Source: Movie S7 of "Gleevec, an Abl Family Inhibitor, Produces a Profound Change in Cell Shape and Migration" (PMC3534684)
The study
The authors culture NBT-II cells, a rat bladder carcinoma line, on collagen-coated surfaces, where the cells migrate individually. They compare untreated cells with cells given Gleevec (imatinib), and examine cell shape, migration, adhesion to the substrate and the forces cells exert.

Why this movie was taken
It is the untreated control for the imaging of adhesions; no Gleevec was given. The cell expresses EGFP-paxillin, a fluorescent version of a protein found in cell-substrate adhesions. It is filmed by total internal reflection fluorescence microscopy (TIRFM), which shows only signal close to the lower surface of the cell. The frames appear to be in inverted grey scale, so darker means more EGFP-paxillin signal. Single panel, 60x objective, one frame every 15 s, 21 frames; the printed clock runs from 00:00 to 05:00, which at this interval is minutes:seconds. No scale bar is visible.

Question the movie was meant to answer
In an untreated migrating cell, where are the paxillin-containing adhesions, what do they look like, and do they change over time?

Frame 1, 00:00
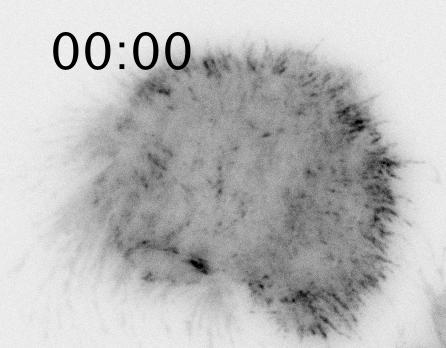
This NBT-II carcinoma cell grips collagen through integrins, whose cytoplasmic tails gather paxillin, an adaptor that links them to signalling kinases and, through partners such as vinculin, to actin. In migrating cells generally, small adhesions form under the advancing lamellipodium; some dissolve within minutes, while others elongate under actomyosin pull, and those at the rear must let go. EGFP-paxillin in the TIRF field reports where that machinery gathers at the ventral membrane, and the untreated cell sets the baseline for adhesion turnover when Abl-family and other imatinib-sensitive kinases are uninhibited.

The cell is already spread and polarised in its adhesions. Short, paxillin-rich streaks crowd its long convex margin, pointing roughly outward, as expected if they align with actin pulling inward; a few thin spikes, probably filopodia or retraction fibres, reach beyond it. Under the cell body, paxillin is mostly diffuse, with scattered small adhesions that may be older ones left behind an advancing edge. The opposite side has few strong streaks and a faint fringe of fine fibres, probably retraction fibres, while one dense adhesion sits beside the concave margin, a likely site of high tension. This suggests the convex margin leads, but a single frame cannot show movement or turnover.

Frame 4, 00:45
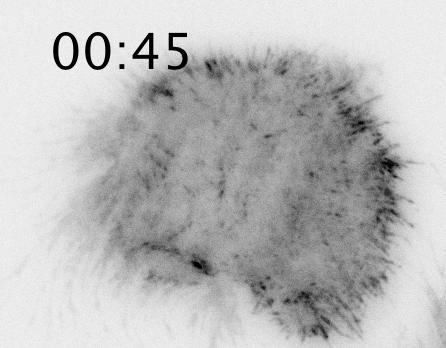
The cell is remodelling its adhesions and has begun to spread at the upper shoulder of the convex margin. A faint paxillin-bearing sheet now reaches past the first row of streaks there, probably a thin lamellipodium driven by actin assembly, while the patch just behind it loses some of its strong signal. At the most outward-bulging stretch paxillin gathers into a denser cluster, and the edge beside it advances little. Scaffold therefore strengthens at some sites and weakens at others. The middle of the upper margin loses some of its thin outer fringe at the same time, so the outline is already shifting slightly toward the convex side.

Many contacts stay recognisable in place. The dense adhesion at the concave margin holds its position while the far end of the paxillin-lined arc beside it fades, consistent with a stable anchor where contractile load may be concentrated. On the opposite flank, a group of inner streaks thins and breaks into smaller pieces, perhaps as paxillin leaves ageing adhesions, although slight shifts in membrane height within the TIRF field could contribute.

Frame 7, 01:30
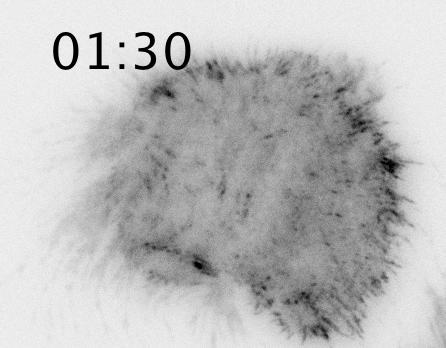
The cell keeps feeding its upper shoulder outward while the middle of its upper margin draws in, so local adhesion turnover now accompanies a slow shift of the outline. The shoulder sheet gains paxillin signal and spreads farther beyond the weakening patch. The dense cluster at the most bulging stretch persists with almost no advance of its edge, perhaps because protrusion there is balanced by retrograde actin flow.

Beneath the cell body, the inner end of one short streak gradually fades while a small group of spots nearer the centre becomes nearly twice as distinct, so paxillin is not simply draining from inner contacts. At the upper margin, the cluster nearest the flank has its strongest signal on its inner side, consistent with an adhesion growing inward along pulling actin, though the change is slight.

On the opposite flank, the outer fringe continues to lose signal and pale gaps between its fine fibres become clearer, probably as membrane withdraws or lifts. The dense concave-margin adhesion stays put. The far end of its arc persists only as weak spots and does not regain its earlier signal.

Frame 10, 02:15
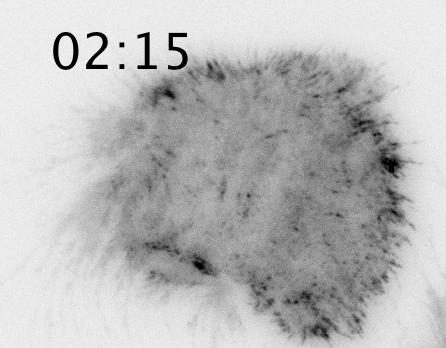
The cell is slowly shifting toward its convex side, advancing at the upper shoulder and starting to push out just above the most bulging stretch. The edge at this new site moves forward by between one and two hundredths of the cell's width in 45 s, probably by actin assembly. The patch behind it keeps losing signal and resolves into separate, roughly parallel streaks, while the dense cluster beside it persists, so adhesions a short distance apart follow different fates. Below the cluster, a curved, loop-like array of contacts remains in place. At the lower end of the convex margin, short strong streaks gather at the rim where signal was weaker, probably adhesions strengthening under pull.

The opposite side gives ground. The upper part of the flank draws inward by a similar distance, and the middle of the upper margin also recedes a little, as expected if contraction and loosening contacts bring the trailing side in. Within the cell, the small central spots and the dense concave-margin anchor hold position. Protrusion on one side with withdrawal on the other supports a leading role for the convex side, though the steps are still small.

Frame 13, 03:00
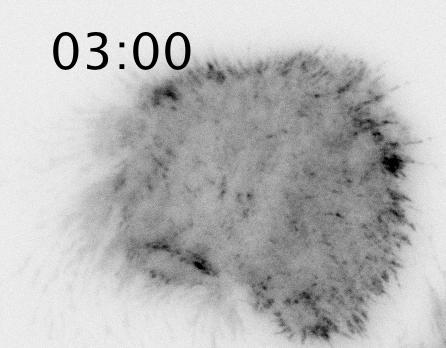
The cell is extending its convex margin locally while keeping its main grip in place. Just above the dense cluster, thin spikes now reach farther out and faint paxillin signal fills in between them, as expected if actin-driven filopodia and a thin lamella extend ahead of the established adhesions. The edge here moves out by about three to four hundredths of the cell's width in 45 s, clearly faster than before. The dense cluster gains signal behind it, consistent with a strengthening anchor, while the older patch beside it continues to weaken.

On the opposite flank, one inner streak gradually becomes more distinct, probably as paxillin collects at a contact under tension or as the membrane there settles closer to the substrate. Paxillin loss on this side is therefore not uniform. The fine fringe outside the streak is fainter and the flank edge has drawn in again, consistent with slow withdrawal, while the fan of fibres below the concave margin is essentially unchanged. Beneath the cell body, a thin streak shrinks to small spots, consistent with disassembly, while nearby central spots and the concave-margin anchor persist.

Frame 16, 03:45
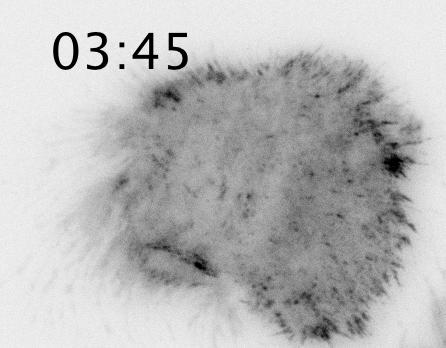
The cell is now pushing out a small lobe of its convex margin, just above the dense cluster. Paxillin signal fills the space between the earlier spikes and grows step by step, until a faint, patchy band lines the lobe's outer rim, four to five hundredths of the cell's width beyond its position 45 s earlier. Actin polymerisation is probably driving a lamellipodium forward between filopodia, with nascent adhesions gathering paxillin beneath it, although membrane settling into the TIRF field could add to the signal. The dense cluster stays behind the lobe, with short spikes radiating from its outer side, and may anchor the actin network against retrograde flow. In other spreading and migrating cells, new adhesions locally slow that flow and give the next protrusion a forward base (PMC2535565).

Below the cluster, the loop-like contacts and their neighbour lose about a third of their signal, consistent with disassembly, and that stretch of margin barely advances. The central spots and concave-margin anchor persist. On the opposite flank, the inner streak strengthens further while the fringe around it keeps drawing in, and the middle of the upper margin recedes too. The cell therefore extends its front while its trailing side withdraws gradually, without any sudden detachment.

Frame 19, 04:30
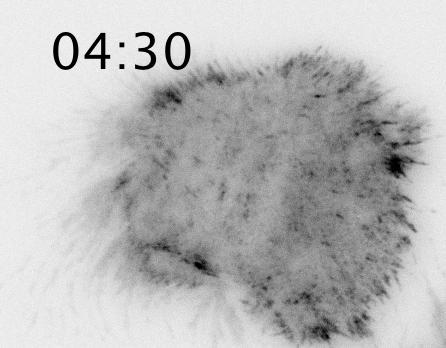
The cell is consolidating its new lobe by building contacts beneath it. The faint, patchy paxillin at the rim resolves over successive frames into stronger, roughly radial streaks, while the rim creeps slightly farther out. Nascent adhesions are probably elongating along actin bundles as myosin pulls on them, and some of the streaks may lie along filopodial shafts. Because the signal becomes organised into streaks rather than rising evenly, membrane settling alone is a less likely explanation. Just behind the lobe, an older patch thins into narrower streaks, consistent with paxillin leaving some contacts as newer ones form ahead; the dense cluster stays in place. The upper shoulder, which spread earlier, now starts to draw back, so protrusion has moved along the margin to the lobe.

Under the body, the central spots that had persisted so far lose about a quarter of their signal, while a small contact nearer the opposite flank nearly doubles, so even long-lived inner adhesions turn over. On the flank, the inner streak holds and a second contact beside it strengthens, perhaps taking up load, as the surrounding edge and the middle of the upper margin keep drawing in. The concave-margin anchor stays fixed.

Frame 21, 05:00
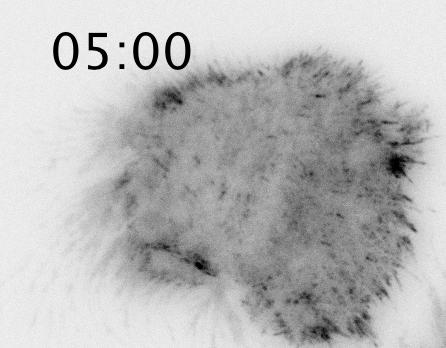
The cell's protrusion has nearly paused while its contacts continue to turn over. The new lobe keeps its radial streaks and its rim barely advances, the older patch behind it continues to thin, and the upper shoulder draws back a little more. Lower on the convex margin the edge creeps outward slightly, so forward movement has not stopped everywhere. On the upper margin, the cluster nearest the flank stays strong but lies farther inward, perhaps because paxillin leaves its outer contacts while inner ones grow. The flank's inner streak weakens modestly over both frames, which could be early disassembly or membrane lifting out of the TIRF field, but the contact beside it stays distinct. Central spots keep fading.

The convex cluster has persisted since it condensed in the first minute, and the concave-margin anchor has lasted all five minutes, so this untreated cell combines long-lived anchors with smaller contacts that form or fade over one to a few minutes. Its footprint on the substrate has moved about a twentieth of the cell's width toward the convex side with almost no change in area. That is slow whole-cell creep, with front extension matched by gradual withdrawal of the flank and upper margin rather than abrupt rear detachment.

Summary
The NBT-II cell grips collagen through integrin adhesions, where paxillin helps couple the receptors to signalling and actin. At 00:00 short radial adhesions crowd the convex margin, while the opposite flank has few strong contacts and a fringe of probable retraction fibres. By 01:30 the cell has concentrated paxillin in one convex cluster, formed small central contacts and spread a thin sheet at the upper shoulder. From about 02:15 it pushes out just above the cluster, spikes reach ahead by 03:00, and by 03:45 a thin lobe fills between them. By about 04:30 radial streaks organise beneath it, consistent with nascent adhesions maturing under pull, while the shoulder draws back. From about 04:00 the central contacts fade.

Protrusion is matched by withdrawal throughout. Much of the convex margin advances by about a twentieth of the cell's width and the lobe by about an eighth, while the middle of the upper margin and the flank draw in by a twentieth or more. The concave-margin anchor and trails on the substrate share only a tiny early shift, so stage drift does not explain this. The footprint creeps about a twentieth of a width toward the convex side at nearly constant area, without abrupt rear detachment. The study's untreated cells in other recordings likewise trail fibres opposite the broad lamella.

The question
Paxillin adhesions lie mostly along the convex and upper margins as short radial streaks and clusters. Smaller spots are scattered under the body, and one dense adhesion with a linear arc marks the concave margin. They do change: the convex cluster strengthens (00:00 to 03:30), the patch above it fades throughout, short streaks build up at the lower rim, the lobe gains contacts (03:00 to 05:00), and central spots appear by 01:30 and are faint by 05:00. On the flank, one streak strengthens as the fringe around it is lost. The concave anchor lasts throughout. The movie answers location and appearance clearly, and change over time partly. Five minutes, one cell and no scale bar give no absolute adhesion sizes or reliable turnover rates. The convex cluster partly saturates, and changes in membrane height can mimic gain or loss of paxillin.

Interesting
1. The convex cluster shifts slightly outward while the upper cluster nearest the flank shifts inward by a few hundredths of the cell's width, and the concave anchor stays still. Contacts could be adding paxillin at one end and losing it at the other, or the flank cluster could be sliding under tension. In other work, a β3-integrin mutation that alters paxillin exchange makes adhesions slide inward (PMC8007706). The shifts are fairly certain, the mechanism is not. Photoactivatable paxillin with traction force microscopy would separate these.

2. Spikes precede the lobe, which fills between them (03:00 to 03:45). Filopodia may template the lamellipodium and its adhesions. In spreading fibroblasts, adhesions on filopodial shafts elongate when a lamellipodium overruns them (PMC4167701). The order is fairly certain, causation speculative. Imaging actin while inhibiting Arp2/3 or formins would test it.

3. The concave anchor joins a paxillin-lined arc that gains signal by about 01:45 while its far end fades for good. A contractile actin cable may run along it and load the anchor. The persistence is clear, the cable a guess. Myosin imaging and laser cutting of the arc, watching whether the anchor loses paxillin, would test it.

